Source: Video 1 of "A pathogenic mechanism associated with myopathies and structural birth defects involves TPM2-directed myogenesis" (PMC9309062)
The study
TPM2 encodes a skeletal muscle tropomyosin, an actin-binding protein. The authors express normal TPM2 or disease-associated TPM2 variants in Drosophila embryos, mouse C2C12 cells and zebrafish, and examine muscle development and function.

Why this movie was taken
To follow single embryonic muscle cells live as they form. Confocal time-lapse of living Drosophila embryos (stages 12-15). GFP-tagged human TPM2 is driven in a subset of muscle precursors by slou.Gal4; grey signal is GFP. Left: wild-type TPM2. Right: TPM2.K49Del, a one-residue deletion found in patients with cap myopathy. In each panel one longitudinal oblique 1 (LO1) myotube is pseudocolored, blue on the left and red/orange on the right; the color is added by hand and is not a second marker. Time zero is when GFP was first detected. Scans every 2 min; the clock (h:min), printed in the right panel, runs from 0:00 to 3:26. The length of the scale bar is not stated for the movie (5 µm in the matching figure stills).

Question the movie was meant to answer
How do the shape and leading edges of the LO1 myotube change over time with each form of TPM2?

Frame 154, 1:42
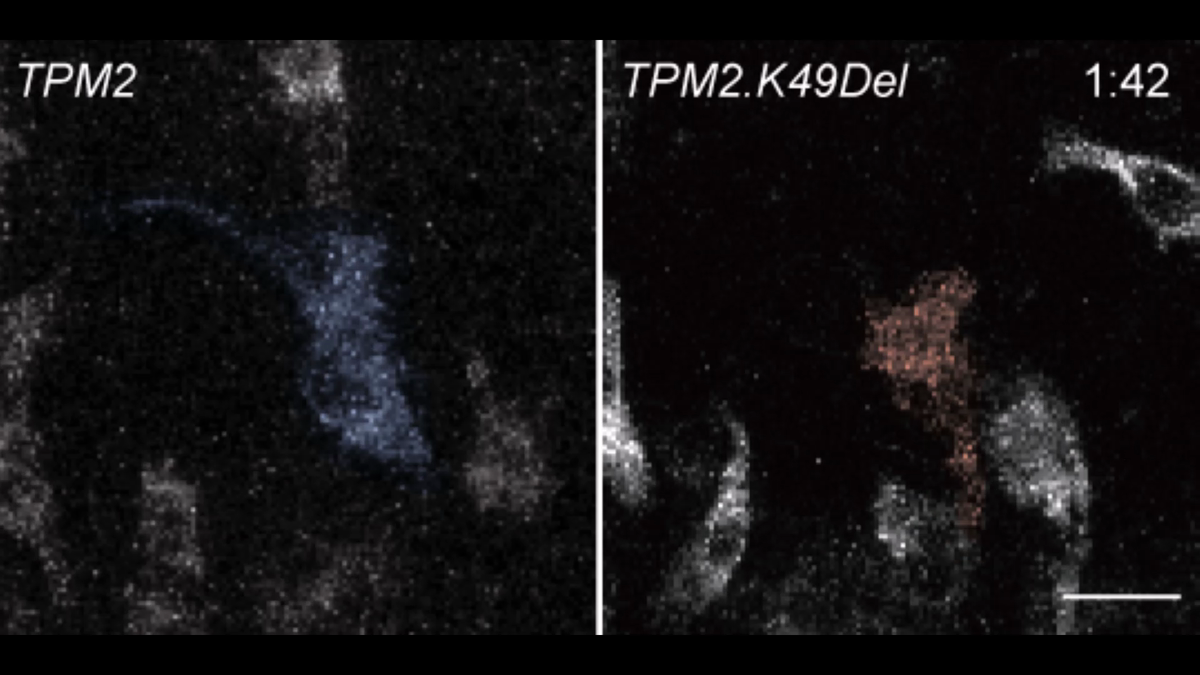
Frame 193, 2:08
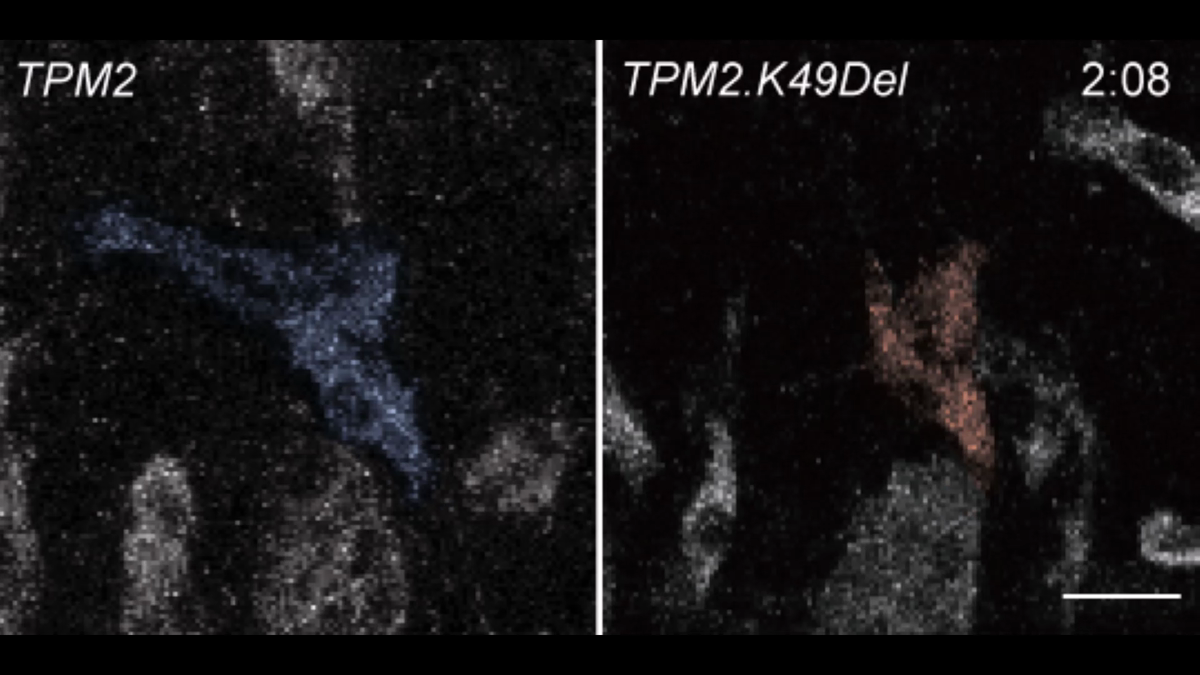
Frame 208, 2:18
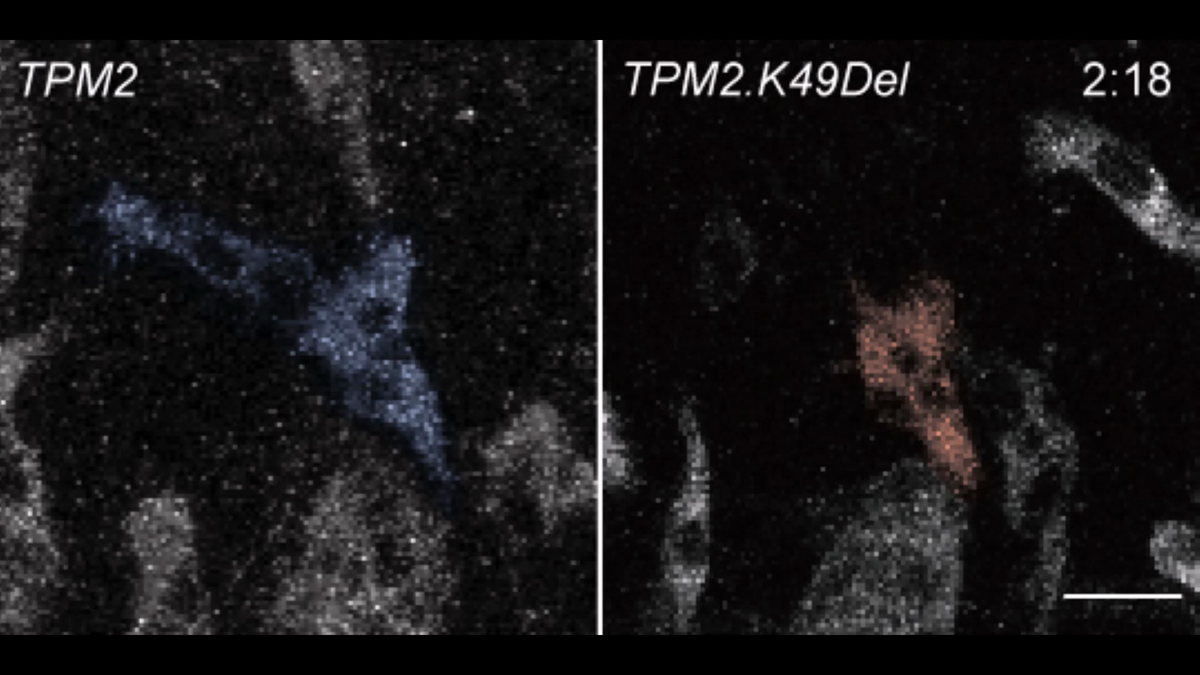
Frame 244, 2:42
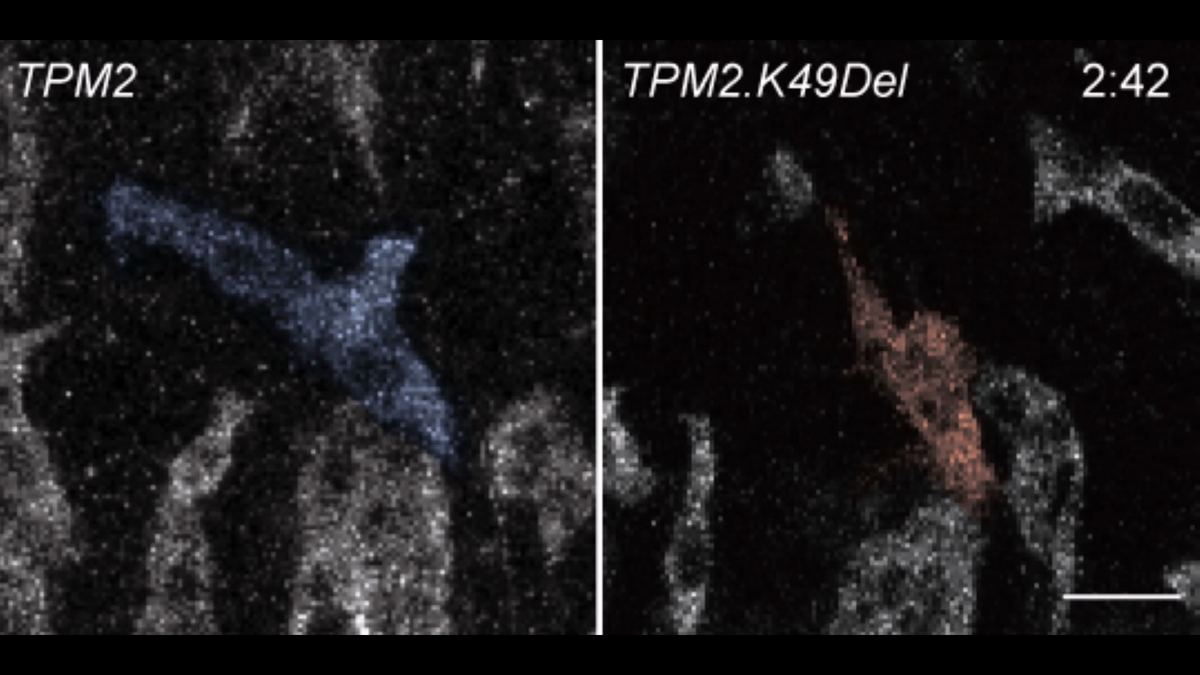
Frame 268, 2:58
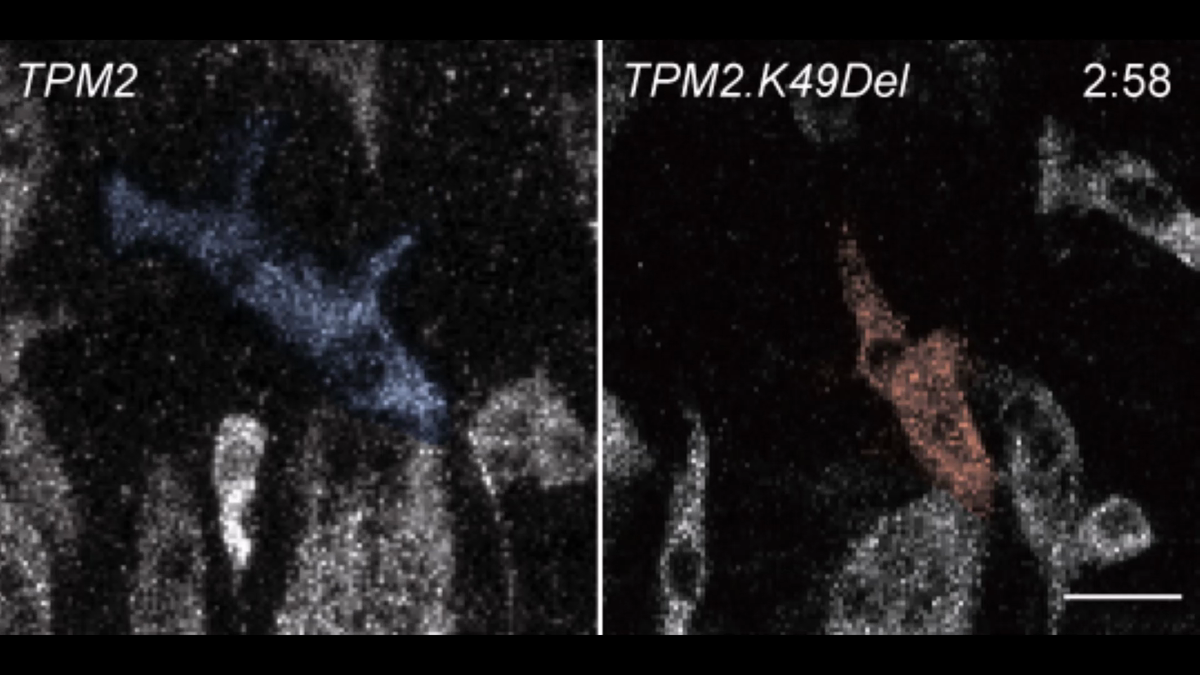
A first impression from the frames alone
K49Del instability may be one-sided: the tail end holds its place while the body moves toward it. From about 1:22 the tail tip stays in roughly the same part of the field to 3:26, while the body rounds up, shifts toward it, fills the tail into a wedge and finally broadens there. Repeated forking, retraction and redirection occur mainly at the opposite end, with extra probing from a flank. Inference: K49Del may spare anchoring or stabilisation at one end and mainly impair the edge that must make the later choice. The shortening would then be the body collapsing toward an anchored end, not failure of both ends. Earlier imaging describes different path choices for LO1's two ends, so a one-sided defect is plausible.

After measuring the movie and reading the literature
Mutant muscle cell stays restless at one end
In 2 of 2 filmed fly muscle cells making a disease form of human tropomyosin, the upper end kept moving after the upper ends of 2 normal cells had settled, while the lower ends wandered about as little as normal ones; whether the lower end is anchored was not tested.

What could not be tested comes first. Nothing here labels tendon cells or integrin, and no tail was cut, so 'anchored' is inference. A fair count of reversals failed because tip steps are mostly noise. Only 2 K49Del and 2 wild-type LO1 cells were available.

LO1 starts upright with two growing ends. The lower, ventral end lies by the ventral muscles; the upper, dorsal end must turn forward. The first reader proposed that K49Del steadies or spares one end, with the body collapsing toward it.

The retained tail is real. In the listed cell its tip varied by 21 px rms from 1:22, the dorsal tip by 37 px, and 22 versus 52 px relative to a neighbouring cell (scale bar about 118 px). The dorsal end forks, withdraws and regrows. The second K49Del cell also keeps a thin tail below a forked top. After removing slow drift the dorsal/ventral ratio is 1.35 [0.86-2.02] and 2.05 [1.13-3.18]: the direction agrees in 2 of 2, but it is clear in only one.

Wild type is needed to interpret this. One wild-type cell is strongly one-sided because its dorsal end relocates (3.55); the other is not (0.83). The cleaner difference is timing. From 1:44 the dorsal tips of both wild-type cells are quiet (20, 13 px), while both K49Del dorsal tips still wander (33, 40 px). Ventral wandering overlaps: 14 and 18 px in wild type, 21 and 13 px in K49Del. Automated tracking partly disagrees, with larger ventral spread in K49Del (24, 28 versus 16, 14 px), so equality of the ventral ends is provisional.

Collapse is weakly supported. Both K49Del cells shorten briefly and then regain length: 298 to 214 to above 300 px, and 314 to 272 to 310 px. In the first, much of the body's descent disappears after drift correction.

The source paper already describes dorsal leading-edge failure and marks only that edge; it plots whole-cell angle and roundness. A review describes the dorsal choice point in normal LO1. Fixed examples look consistent but are few and uncounted. An E122K cell with a shifting ventral tip warns against extending this to other variants.

So the defect's dorsal bias is plausible and largely known. What remains is a small tip-by-tip refinement in two cells. Active anchoring, trapping between growing neighbours, and an easier task for the ventral end are still open.

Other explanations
1. Ventral anchoring spared by K49Del, with the body collapsing toward it: about 10%. For: the tail remains while the body rounds in 2 of 2 K49Del. Against: length recovers in 2 of 2; drift-corrected body descent is small; wild-type ventral ends are equally quiet. The needed tests (recoil after cutting, integrin, tendon label) cannot be run here.
2. Passive trapping between the growing dome-shaped muscle and rounded neighbour: about 15%. For: the tip follows that gap in 2 of 2 K49Del; K2 tail rms falls from 31 to 18 px relative to dome or neighbour, which also fits shared drift. Not separable from adhesion.
3. Tracking, drift, focus or hand-colouring artefact: about 10%. For: faint early GFP; wild-type dorsal process is uncoloured at 1:28; automated and hand ratios disagree for WT2 (2.42 versus 0.83) and K2 (1.20 versus 2.05). Against: forks and retained tails are plain by eye, and the wild-type dorsal relocation is detected (net x -162 px).

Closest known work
Nearest: PMC9309062 (source, opened): same cells, dorsal-edge failure, retraction and third edge; lacks separate measurement of the ventral tip.
PMC11417883 (opened): LO1's dorsal edge reaches a choice point at 60 min and turns to the anterior attachment site; no K49Del tip comparison in passages read.
PMC8828718 (opened, passages): LO1 wrong attachment and rounding in bsd mutants; no end-by-end comparison in passages read.
PMC6127725 (opened, passages): integrin quiets filopodia at attaching lateral transverse tips; a possible mechanism, other muscles.
PMC8762229 and PMC3769345 (search abstracts only): searching filopodia in myotubes; K49del rods in cultured human cells.
Left as new: only that, in 2 K49Del cells, ventral wandering overlaps wild type while late dorsal wandering does not.

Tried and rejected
Automated spread ratios, drift-corrected: WT1 3.90 [1.08-6.77], WT2 2.42 [1.94-3.15], K1 1.71 [1.04-4.19], K2 1.20 [0.94-1.52]; uncorrected, every interval includes 1. My first draft rested on these to say wild type is at least as one-sided; I withdrew that, because the mask missed the faint wild-type dorsal process and hand marks did not reproduce WT2. Those automated drift-corrected ventral rms values were also larger in K49Del (24, 28) than wild type (16, 14), against ventral equality; the hand-marked detrended values overlap. Step sizes are noise-dominated and similar at both ends (K1 13.6 versus 10.7 px), so the reversal-rate test is inconclusive. Phase-correlation drift is affected by moving neighbours. With a simulated 10 px marking error K1's ratio interval is 0.96-1.68. The first tracking script gave no output. The two wild-type panels were checked as separate recordings: best match 0.27-0.57 versus 0.83-0.86 for neighbouring scans.

